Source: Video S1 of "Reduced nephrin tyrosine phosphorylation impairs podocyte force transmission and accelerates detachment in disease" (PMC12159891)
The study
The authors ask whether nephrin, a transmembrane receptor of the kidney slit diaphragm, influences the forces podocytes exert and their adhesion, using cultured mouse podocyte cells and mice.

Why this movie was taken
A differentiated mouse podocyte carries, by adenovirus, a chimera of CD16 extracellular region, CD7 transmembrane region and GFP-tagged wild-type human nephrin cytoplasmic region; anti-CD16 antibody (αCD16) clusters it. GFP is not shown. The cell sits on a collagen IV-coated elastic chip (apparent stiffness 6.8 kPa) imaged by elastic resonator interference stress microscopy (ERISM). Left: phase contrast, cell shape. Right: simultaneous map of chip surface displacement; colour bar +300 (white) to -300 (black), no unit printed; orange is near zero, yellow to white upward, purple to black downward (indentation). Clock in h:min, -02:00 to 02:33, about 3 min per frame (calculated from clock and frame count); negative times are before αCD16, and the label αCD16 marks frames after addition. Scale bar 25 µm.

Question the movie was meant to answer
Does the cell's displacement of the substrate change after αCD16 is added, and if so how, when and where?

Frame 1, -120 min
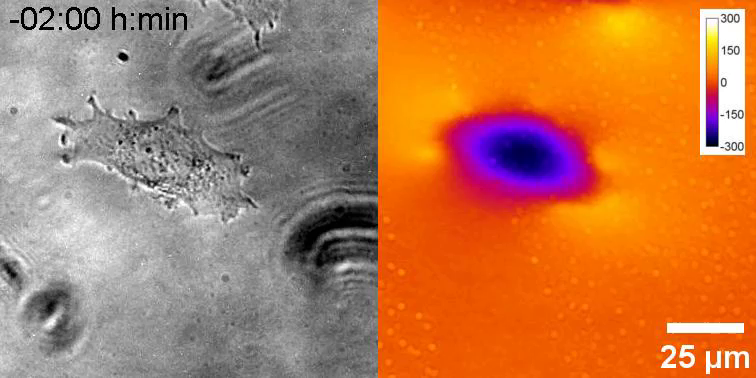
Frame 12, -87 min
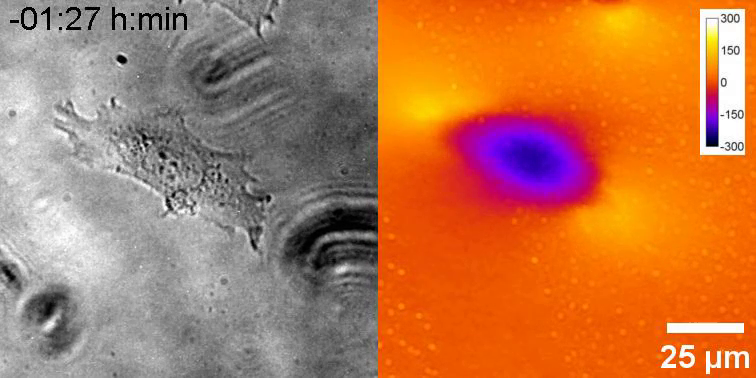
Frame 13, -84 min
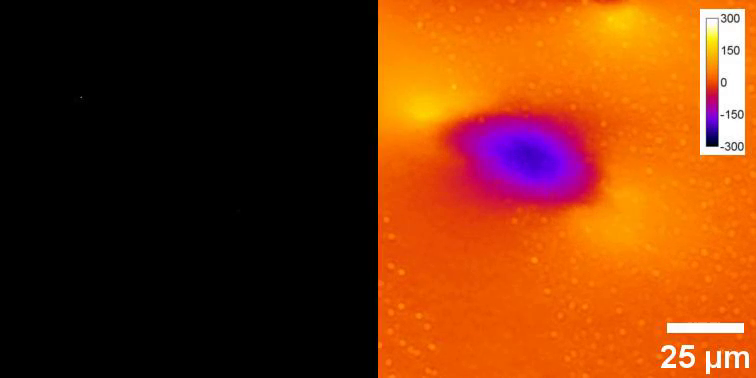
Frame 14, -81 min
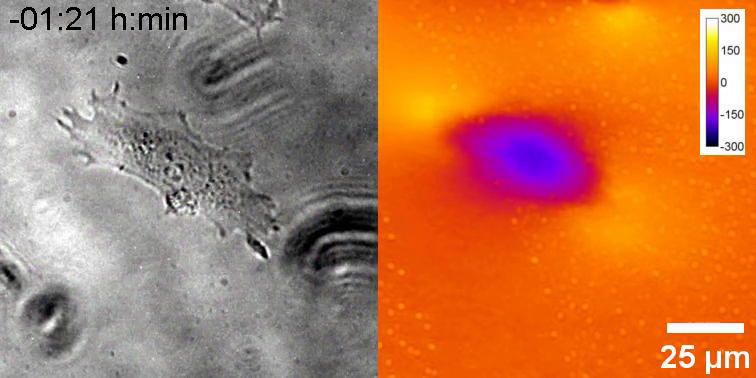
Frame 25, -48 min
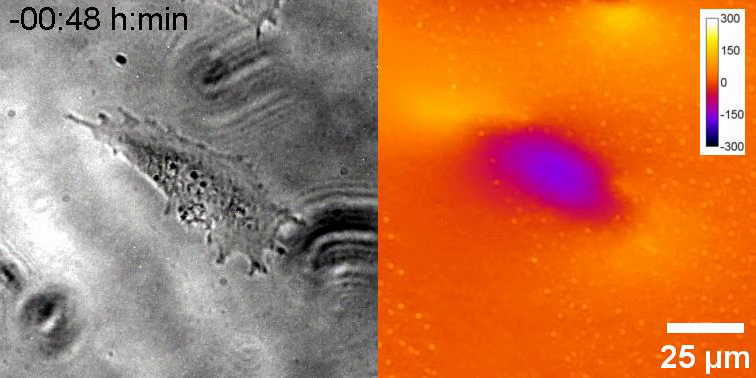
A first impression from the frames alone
The decay after αCD16 resembles the decay at the start of the baseline. Seen: the podocyte starts near -275 and eases to about -150 within roughly an hour without antibody. After αCD16 it reaches -300, plateaus for about 30 min, and eases to about -150 by 96 min. Both runs begin at a possible handling point. Inference: part of both could be one relaxation programme after disturbance such as medium change, temperature or flow, with nephrin clustering perhaps adding the plateau and the extra depth. The plateau is the feature that differs most, so it may be a better readout than peak depth.

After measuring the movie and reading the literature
Cell's pull also faded before antibody was added
In one filmed kidney cell the pull on its soft substrate fell by about 40% before any antibody was present, much as it fell after its antibody-linked rise, but no mock-treatment test exists and the control cells give little support to a shared response to handling.

No mock exchange, matched-serum control or earlier frames are available, so whether handling caused the falls cannot be tested directly. Everything below rests on one cell, with one decline before antibody and one after.

A podocyte pulls inward at its edges and presses a pit into soft substrate; pit volume stands in for its force. The first reader noticed that the pit shrinks before αCD16 and that the later shrinkage looks alike. The baseline fall is real: volume drops from 185 to 109 µm3 between -120 and -66 min. After αCD16 it climbs to 206-227, holds from 12 to 42 min, and reaches 139 at 81 min, with a rebound at 66 min. The fractional falls are 41% and 39%. Drift does not explain them.

The plateau is not unique to the antibody period: the baseline holds 163-185 µm3 for 33 min before dropping, and a delayed drop fits better than an exponential. Depth after αCD16 is clipped in 6 of 11 plateau frames.

Is it one programme? Four random-walk tests give p = 0.03 to 0.13, which is weak. The neighbour is mixed: its rim barely changes in baseline, but its visible pit edge eases alongside and it deepens at 0 min. In the paper, 20 of 31 wild-type and 7 of 45 unphosphorylatable-nephrin cells rise over 20% after the same addition (counts calculated). Handling alone therefore does not account for the group response, though it may act in some cells. Plotted baselines show no common fall but begin at -1.5 h.

My first thought, that narrowing and movement lowered the force, failed: area and width hardly change from -90 to -66 min, and the pit speeds up from 0.11 to 0.37 µm/min only afterwards. In this cell force fell before movement; cause is untested. A spontaneous fall followed by a separate nephrin-linked rise and return remains the simplest account. Return to a contractile set point is known after RhoA activation, and force fluctuation in single cells is known.

Cautions on the movie: displacement maps repeat in several baseline slots, and a 13.5 µm jump at 0 min suggests unrecorded time, consistent with the unplotted 0-0.5 h in Fig 2F-G. The representative trace in Fig 2E has a flat baseline, unlike this cell. Adhesion signals in Fig 3 remain raised at 90-150 min, when this cell's force is nearly back. For this cell the mean rise is 24% against the whole baseline and 51% against its last hour.

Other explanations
A. Shared relaxation after handling (the reader's reading). For: similar fractional falls (41%, 39%), neighbour's pit edge r = 0.85, neighbour deepens at 0 min, one test at p = 0.03. Against: no handling documented at -120 min (media last replaced day 11); delayed drop; neighbour's rim nearly steady in baseline and, after αCD16, peaking at about 66 min, later than the main pit; Y3F cells as a group do not rise. Untested by mock exchange. About 15% for a material part in both falls.
B. Serum or medium step at addition. The clustering protocol gives αCD16 in 10% FBS after 2% FBS; not stated for ERISM. For: neighbour deepens at 0 min. Against: Y3F as a group. Could add to the jump, cannot explain the baseline. About 10%.
C. Zero-level, focus or display error. Background moves about 20 units against about 120 of pit change. About 3% for the falls; the clipped peak after αCD16 is real.
D. Unrecorded time at addition. For: 13.5 µm jump, three repeated maps before 0 min, dashed 0-0.5 h in Fig 2F-G, and the Fig 2C '0.5 h' panel resembling movie 0-3 min (by eye). Against: rapid contraction could also move the pit, and the Fig 2C '-0.5 h' phase panel resembles about -80 min, so no single clock shift is established. About 60%; compatible with the best explanation or with A.
E. Force loss that precedes and permits migration. The order is seen once; causality is untested. Compatible with the best explanation.

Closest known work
Nearest: PMC5477492 (passages opened). After transient optogenetic RhoA activation, single-cell strain energy rises and returns to its baseline, called a contractile set point. Same: rise and return. Differs: 15 min activations, no nephrin, no spontaneous fall for comparison.
PMC12159891 (source, passages opened): rise and return after clustering; not the baseline fall.
PMC9179447 (passages opened): unstimulated single cells show erratic traction fluctuation over 1 h. Differs: gastric cancer cells, micropatterns, no stimulus.
PMC3237483 (passages opened): CD16-nephrin clustering and lamellipodia, with a CD16-HA control; no force in the passages read.
PMC12203975 (passages opened): review; cites the source result, nothing on handling in the passages read.
Searches 20 and 24 gave no direct match for exchange-evoked traction transients (titles and openings only).
Left as new: one podocyte whose unstimulated fall equals its post-clustering fall in fraction; n = 1.

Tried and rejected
Narrowing or migration as the cause of the baseline fall: rejected, both follow it; the earlier volume-area correlation (r = 0.48) reflects later loss of area. Exponential relaxation from frame 1: poorer fit. A fit comparison corrected for effective sample size was discarded because the two models got different sample sizes. Curve alignment as proof of one programme: p = 0.03-0.13 across four tests, no correction for multiple tests. Neighbour as handling sensor: mixed, and its pit is mostly off-screen. Matching the movie cell to a Fig 2F trace: inconclusive. Segmentation after 0 min loses parts of the cell and was not used.

